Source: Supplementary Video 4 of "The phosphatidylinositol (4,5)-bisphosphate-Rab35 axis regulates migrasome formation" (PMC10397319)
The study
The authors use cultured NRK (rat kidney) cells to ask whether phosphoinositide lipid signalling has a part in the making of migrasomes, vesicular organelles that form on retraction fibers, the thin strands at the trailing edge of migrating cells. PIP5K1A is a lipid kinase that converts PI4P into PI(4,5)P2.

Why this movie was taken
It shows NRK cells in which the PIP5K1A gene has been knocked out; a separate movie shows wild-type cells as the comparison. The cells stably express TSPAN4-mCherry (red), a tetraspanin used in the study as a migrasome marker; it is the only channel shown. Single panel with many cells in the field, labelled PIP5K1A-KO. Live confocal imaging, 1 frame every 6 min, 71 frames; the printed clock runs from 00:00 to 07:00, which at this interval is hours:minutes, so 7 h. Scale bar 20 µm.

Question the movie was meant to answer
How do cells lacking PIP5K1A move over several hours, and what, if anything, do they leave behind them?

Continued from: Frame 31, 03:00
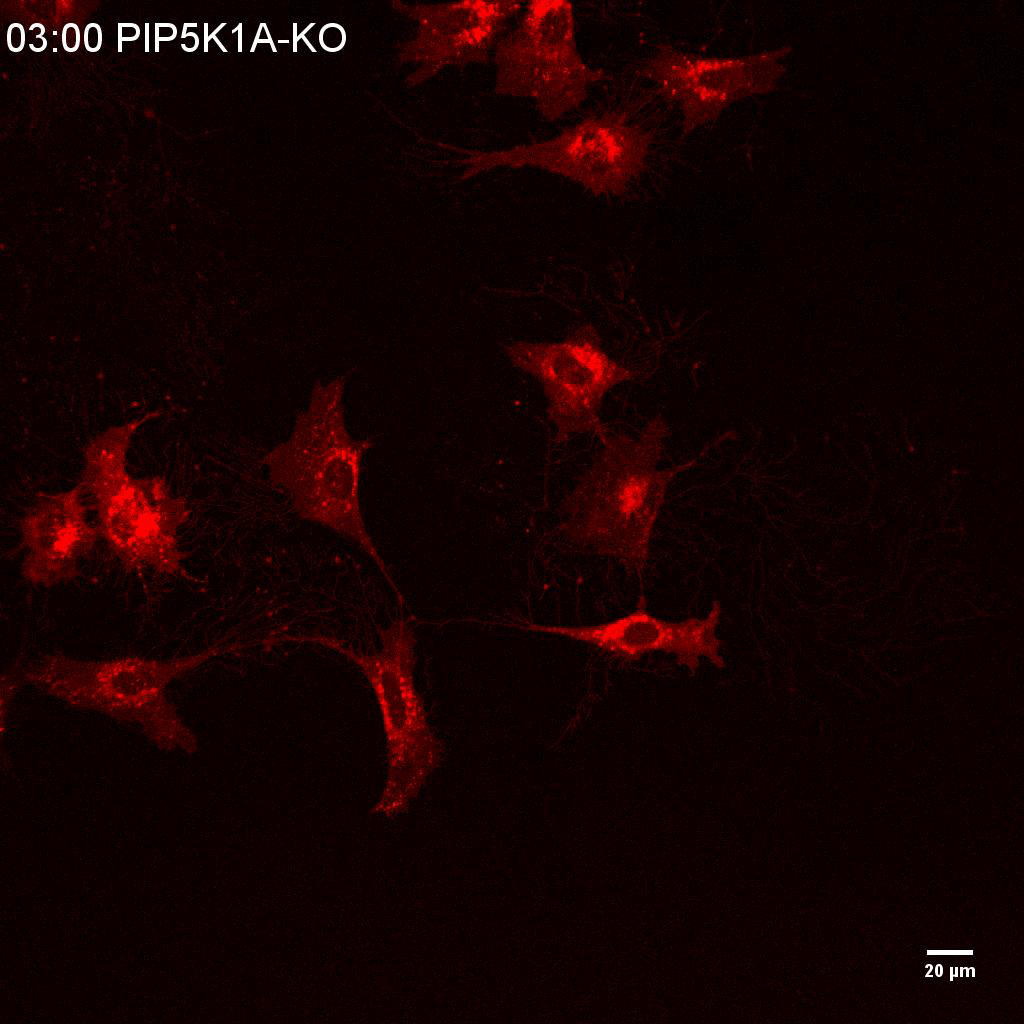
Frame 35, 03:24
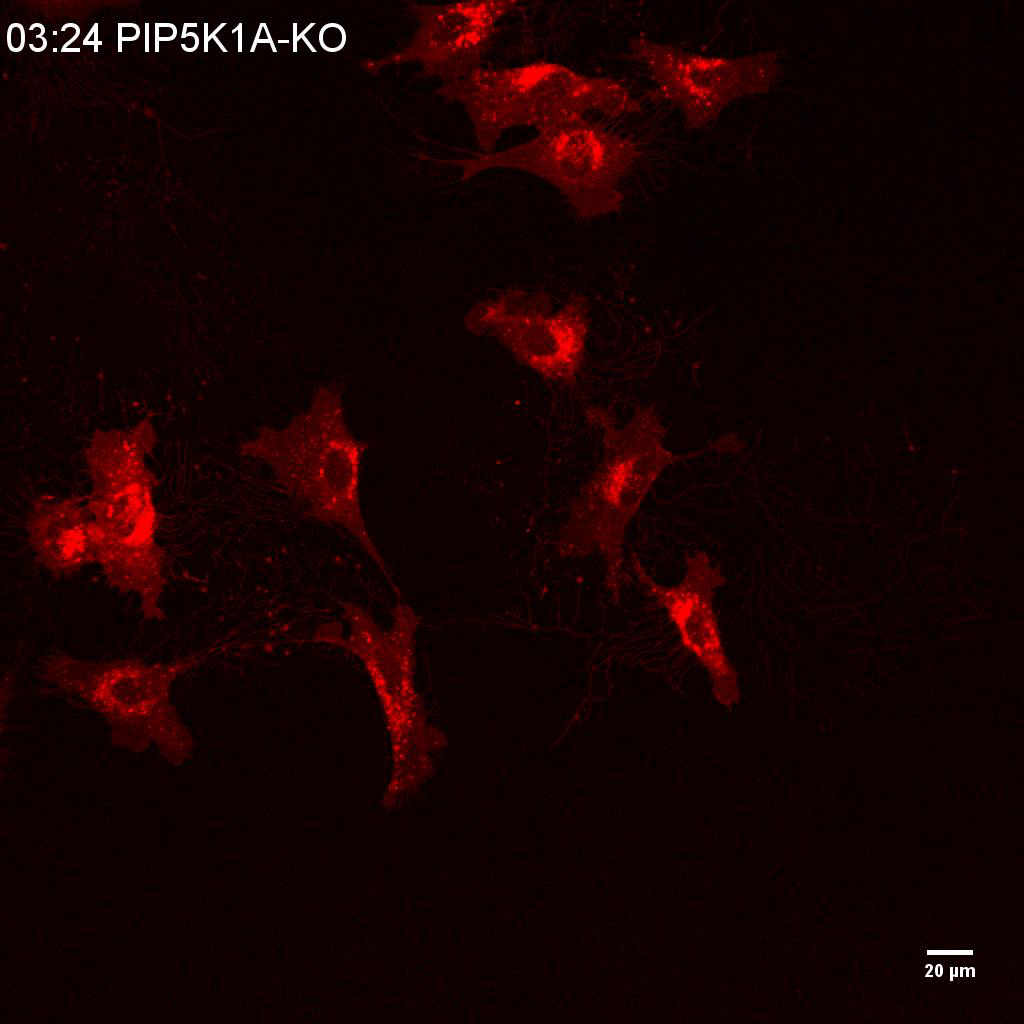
The spindle cell finally frees the tail that had held it back. The thick tail shortens almost completely between 03:00 and 03:06, leaving one long, thin strand on its old line and, as the body moves off, a comb of fine fibers behind it. The speed suggests built-up contractile tension outlasting the rear adhesions. The nucleus then advances about 25 µm, and the cell turns into a new axis, with lobes at its upper and lower right and a short tail toward the far-right cell.

The cell above lets go of the far-right cell by 03:24, after its lamella has opened on the opposite side. Its nucleus moves about 20 µm away, again fitting contact inhibition.

The daughters stay stalled about 115 µm apart; the right-hand one pulls its sibling-facing arm back into a short lobe. Several dots stand out on the strands that arm has vacated, and two of them gain about 1.5 to 1.8-fold in TSPAN4 from 03:00. Membrane left by the withdrawing arm may have seeded them, but their continued gain suggests small growing migrasomes. The freshly made comb looks smooth, though it is under 20 minutes old, and the isolated dot is unchanged.

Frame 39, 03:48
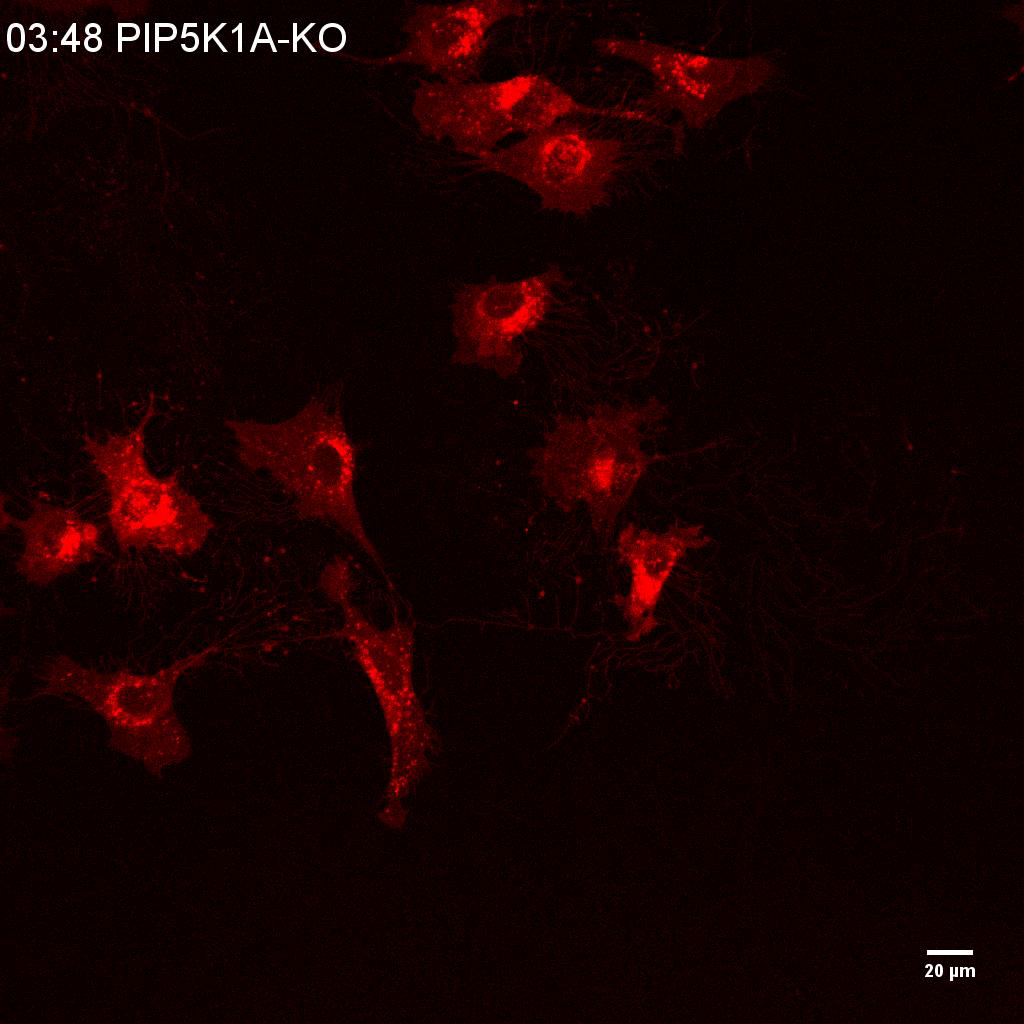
The spindle cell reverses. Its lower lobe narrows at 03:30 and is pulled in by 03:36, while the short tail facing the far-right cell reopens as a lamella, so the axis I described at 03:24 was short-lived. Its nucleus moves back about 35 µm, leaving a new comb of fibers. With the old tail released, a switch in the dominant Rac-driven front probably redirected contraction against the weaker lobe.

This lamella reaches the far-right cell around 03:36–03:42. That cell's lower lobes narrow to a thin tail as it spreads upward and leftward. This fits contact inhibition, although the retraction begins at about the time of contact and the right arm is also thinning.

The cell above moves another 23 µm or so, then turns its lamella downward, leaving a fan of fibers. The daughters remain stalled; the right-hand one's sibling-facing arm thins to a strand as a small lobe opens beside it.

The new fibers are mostly smooth. On the trail of the spindle cell's abandoned lower arm, now about an hour old, one TSPAN4 dot brightens roughly fourfold, as a growing migrasome would. Another appears where the right-hand daughter's arm has thinned and could be trapped membrane. The isolated dot is unchanged.

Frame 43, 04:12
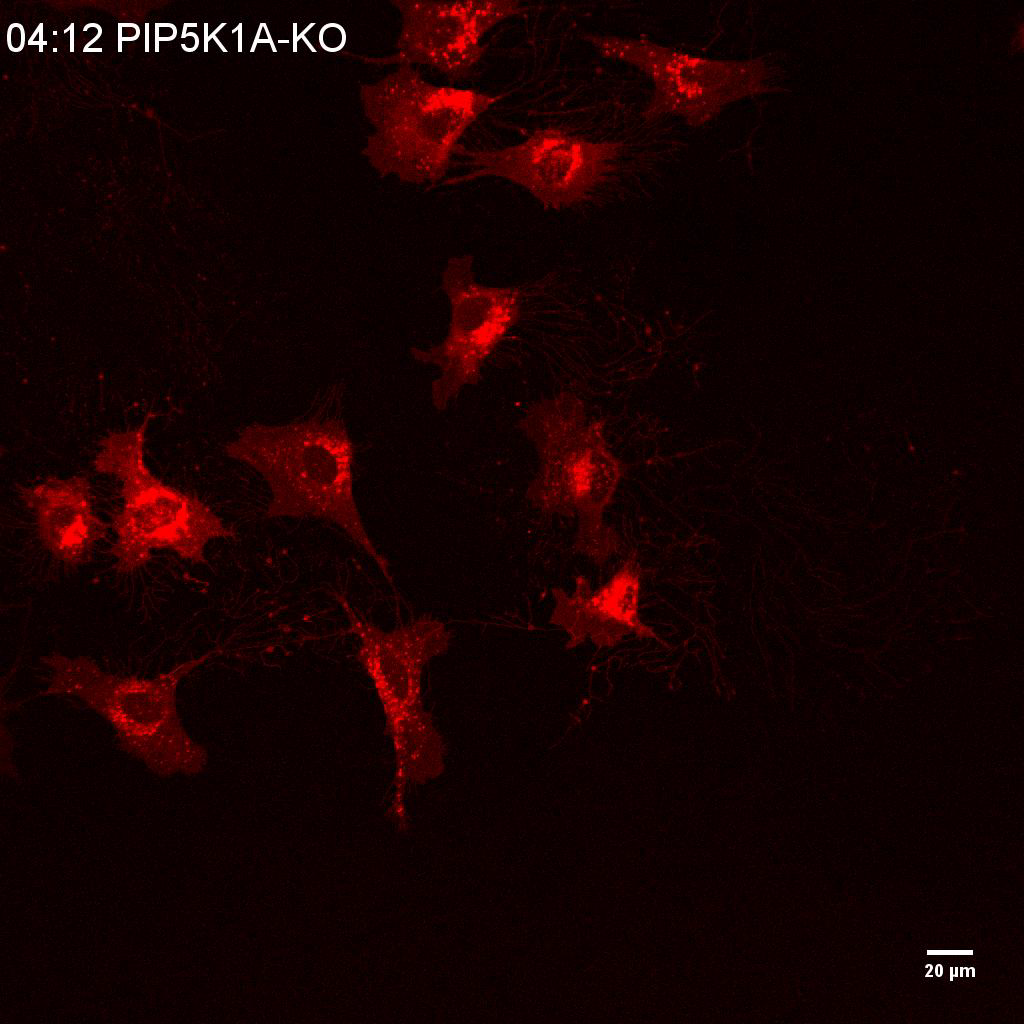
The spindle cell reverses again. A small lobe opens at its lower left by 03:54 and broadens into a lamella by 04:12, while its upper lobes and right arm collapse and its nucleus moves about 20 µm. Meanwhile, the far-right cell replaces its thin tail with a lobe that reaches the spindle cell around 04:00–04:06. Contact may have hastened the withdrawal, but the new front opened before this lobe arrived. The far-right cell's advance into contact argues against a simple mutual repulsion.

In the upper group, one cell pulls in its right arm and shifts its nucleus about 35 µm leftward, stretching strands between itself and its neighbour. The cell above creeps on, its front dividing. The right-hand daughter loses its small sibling-facing lobe by 04:00 and spreads to the upper right, its lower end thinning to a tail.

Fibers keep forming without PIP5K1A, and the new ones look mostly smooth. A few dots still grow: the one on the spindle cell's abandoned lower-arm trail gains about 1.7-fold in TSPAN4, and one between the daughters nearly doubles as it slides along its strand. The isolated dot holds its signal, so a general change of focus does not explain this.

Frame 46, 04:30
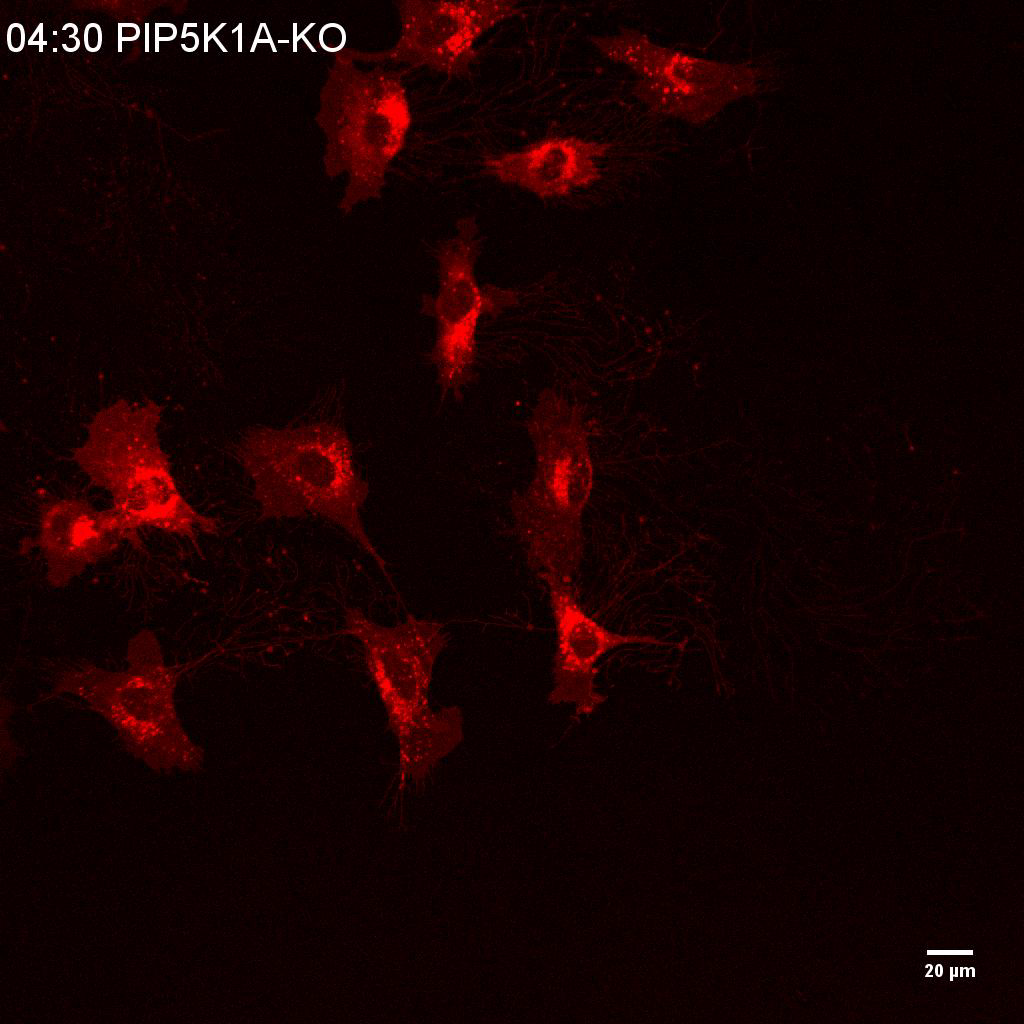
The spindle cell commits to its newest front. Its nucleus moves about 25 µm as the left-facing lamella turns into a downward lobe and the rear stretches into a tapered tail, exposing a fan of fine fibers. Its upper end still meets the far-right cell, whose lower lobe broadens while its right flank withdraws. The spindle cell moves away but its partner keeps pushing in, so contact inhibition is at most one-sided.

In the upper group, the leftward cell advances another 25 µm or so. The thick tethers to its neighbour thin and part by 04:30, and that neighbour contracts, probably recoiling as shared tension is lost. The cell above stretches into a narrow spindle and nearly stalls.

In the left group, one cell converts a narrow arm into a broad lamella by 04:24. Both daughters open small new lobes.

The fresh fibers look smooth. The spindle cell covers bright dots on its older trail, so their fate is hidden; the isolated dot still shows no growth.

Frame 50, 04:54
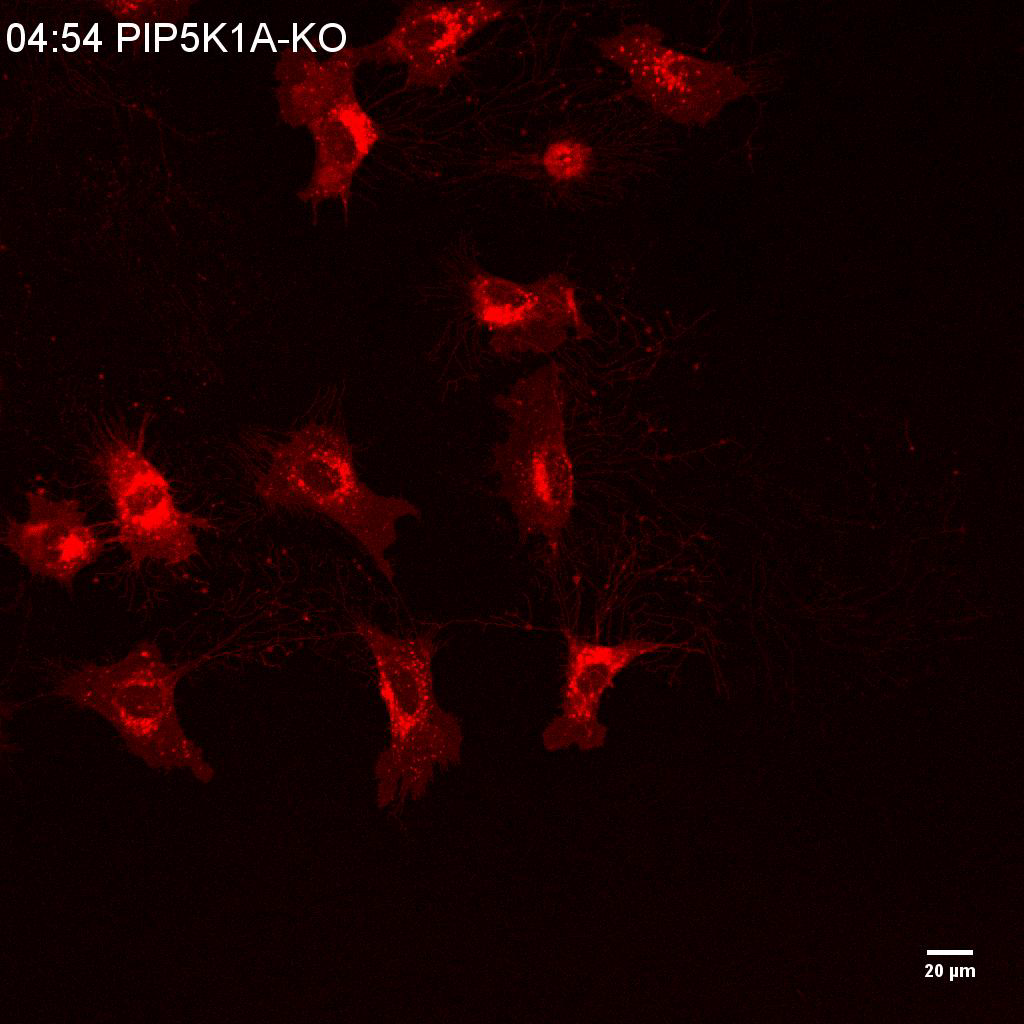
A second cell appears to enter mitosis. The upper-group neighbour that had been tethered to the leftward cell draws in from 04:36 and is a compact ball by 04:54, without a clear nuclear outline and ringed by fibers on its old footprint. Its contraction at 04:30, which I called recoil, was therefore probably early rounding; only division would settle this.

The spindle cell and far-right cell separate. The far-right cell, which I had described as pushing in, narrows its lower lobe to a tether and spreads upward; the spindle cell moves about 15 µm away behind a new lower lamella, leaving a fiber comb. The cell above turns about 90° and advances 20 µm onto its older fibers. In the left group, a broad lamella collapses mostly between 04:48 and 04:54, also exposing a comb, while the right-hand daughter reopens its tail as a lamella.

New fibers still look mostly smooth. One dot between the first daughters fades to about a third of its 04:30 signal, so not every TSPAN4 dot lasts; it may have collapsed back into its fiber or ruptured. The far-right cell's lamella reaches the isolated dot at 04:54, where it still shows, more dimly, against the lamella's edge.

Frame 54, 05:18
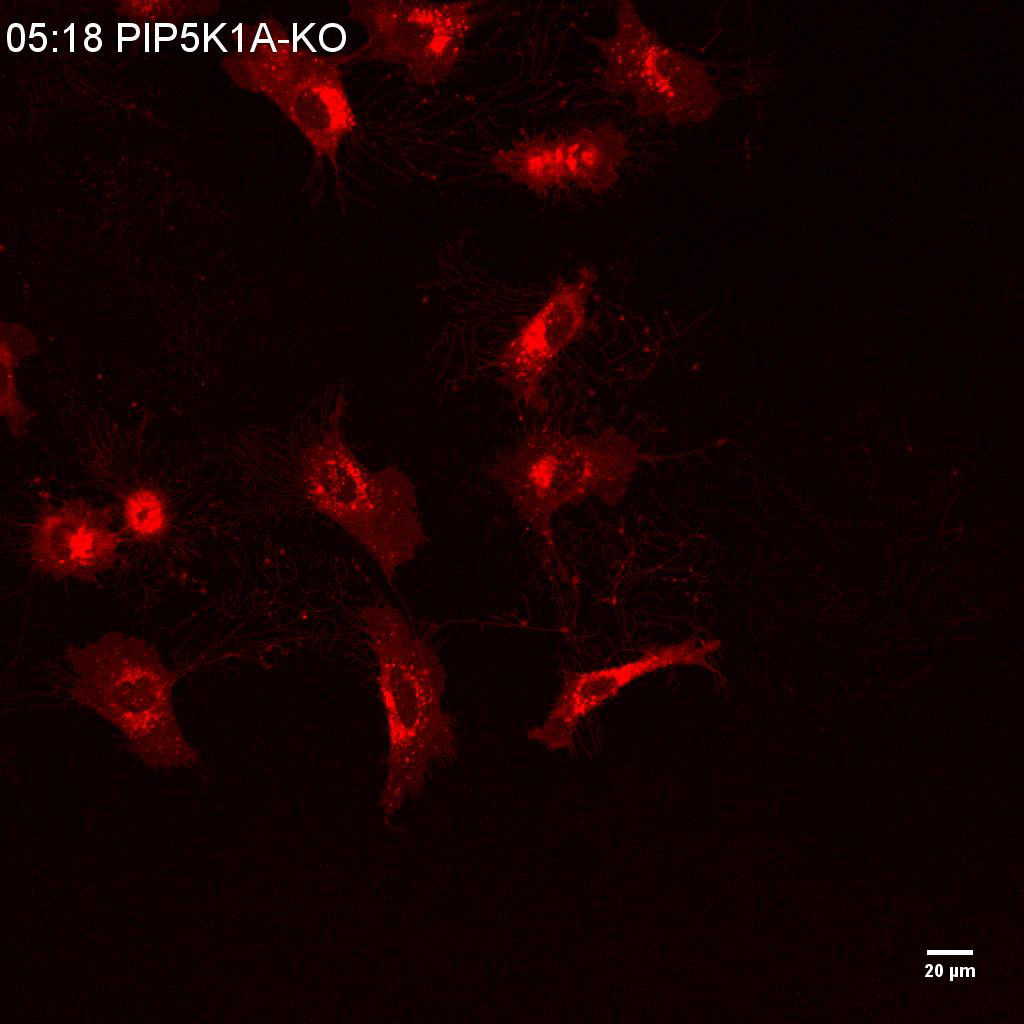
The second mitosis is confirmed. The rounded upper-group cell stays a ball at 05:00, cleaves into two lobes by 05:06, and its daughters are flattening by 05:18 within the mother's fiber halo. A left-group cell, already contracted at 04:54, is a compact ball by 05:12, its membrane pinned by fibers, probably a third mitotic entry. Division without PIP5K1A is therefore not a single exception.

The cell above pushes a process down to the far-right cell by 05:00, its nucleus moving about 25 µm. The far-right cell then loses its upper lobe and opens a lamella to the right by 05:12, consistent with one-sided contact inhibition. The isolated dot shifts about 7 µm as that lobe withdraws and is left outside it, so the cell probably dragged it without taking it up.

The spindle cell's lower lamella shrinks as its right arm thickens, and its nucleus barely moves. Fibers that ran taut to its upper edge now lie as a loose, curved network, probably detached and relaxed. One spot on it brightens about fourfold between 05:00 and 05:12, perhaps only because slackened fibers bunch there. A dot on the fibers between the leftward cell and the dividing neighbour gains about fourfold in TSPAN4 without such a rearrangement, better fitting migrasome growth.

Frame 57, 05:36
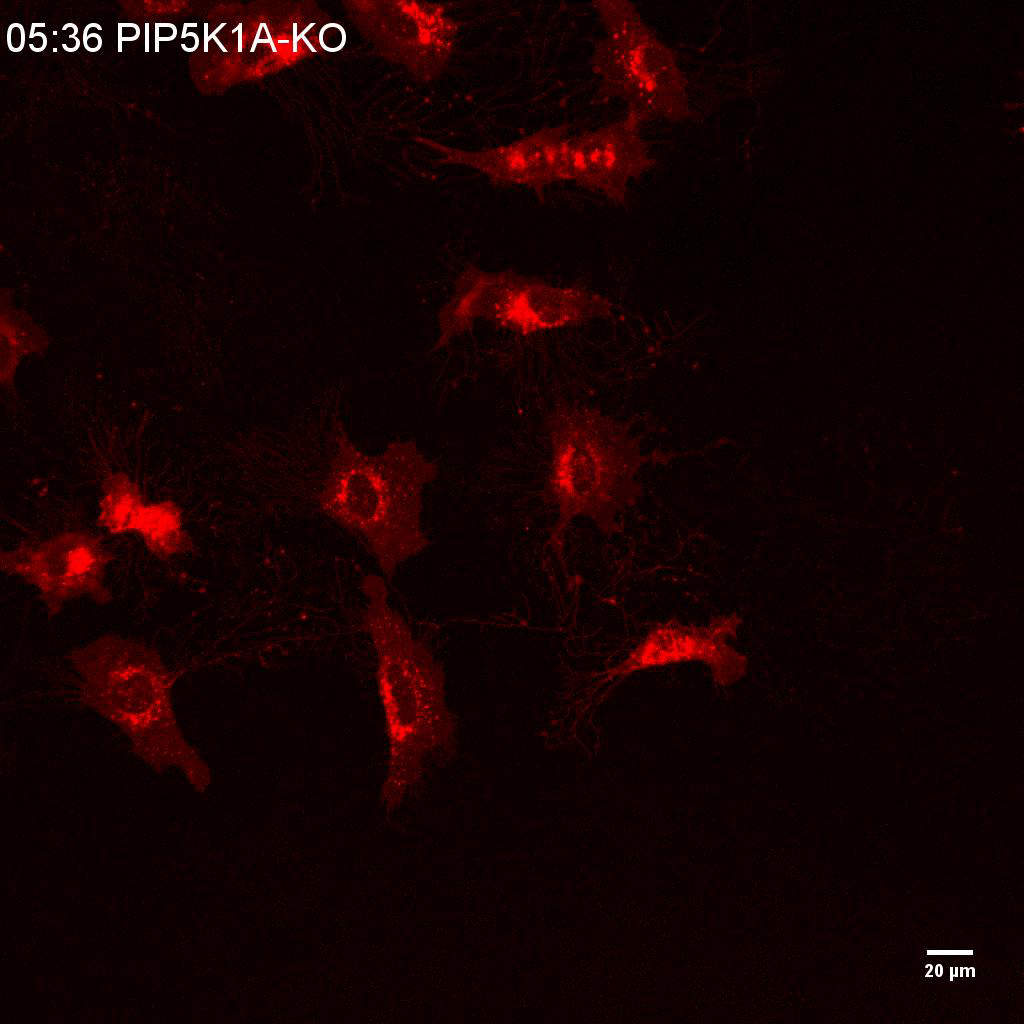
The third mitosis is confirmed: the left-group ball stays compact through 05:24, cleaves into two lobes by 05:30, and its daughters begin flattening within the mother's fibers by 05:36. Completed divisions are now frequent enough that PIP5K1A is clearly dispensable for cleavage here. The upper-group daughters respread but remain close; one sends a long arm over the fibers beside it.

The spindle cell ends its stall. Its lower lamella collapses by about 05:30, its nucleus moves roughly 35 µm along the thick right arm, and a new lobe opens ahead. The abandoned lamella becomes a branched fan of fibers, as expected when contraction outpaces rear adhesion release. The leftward cell likewise leaves long fibers.

The cell above opens a left lamella by 05:24, then withdraws the process touching the far-right cell, again fitting contact inhibition. The far-right cell loses its left flank but spreads upward after it.

Fresh fibers look mostly smooth. The dot on the fibers between the leftward cell and the upper-group daughters brightens a little more, by about a fifth, so its growth is slowing. The bright spot on the relaxed network gains about 1.3-fold, which could be growth or further bunching.

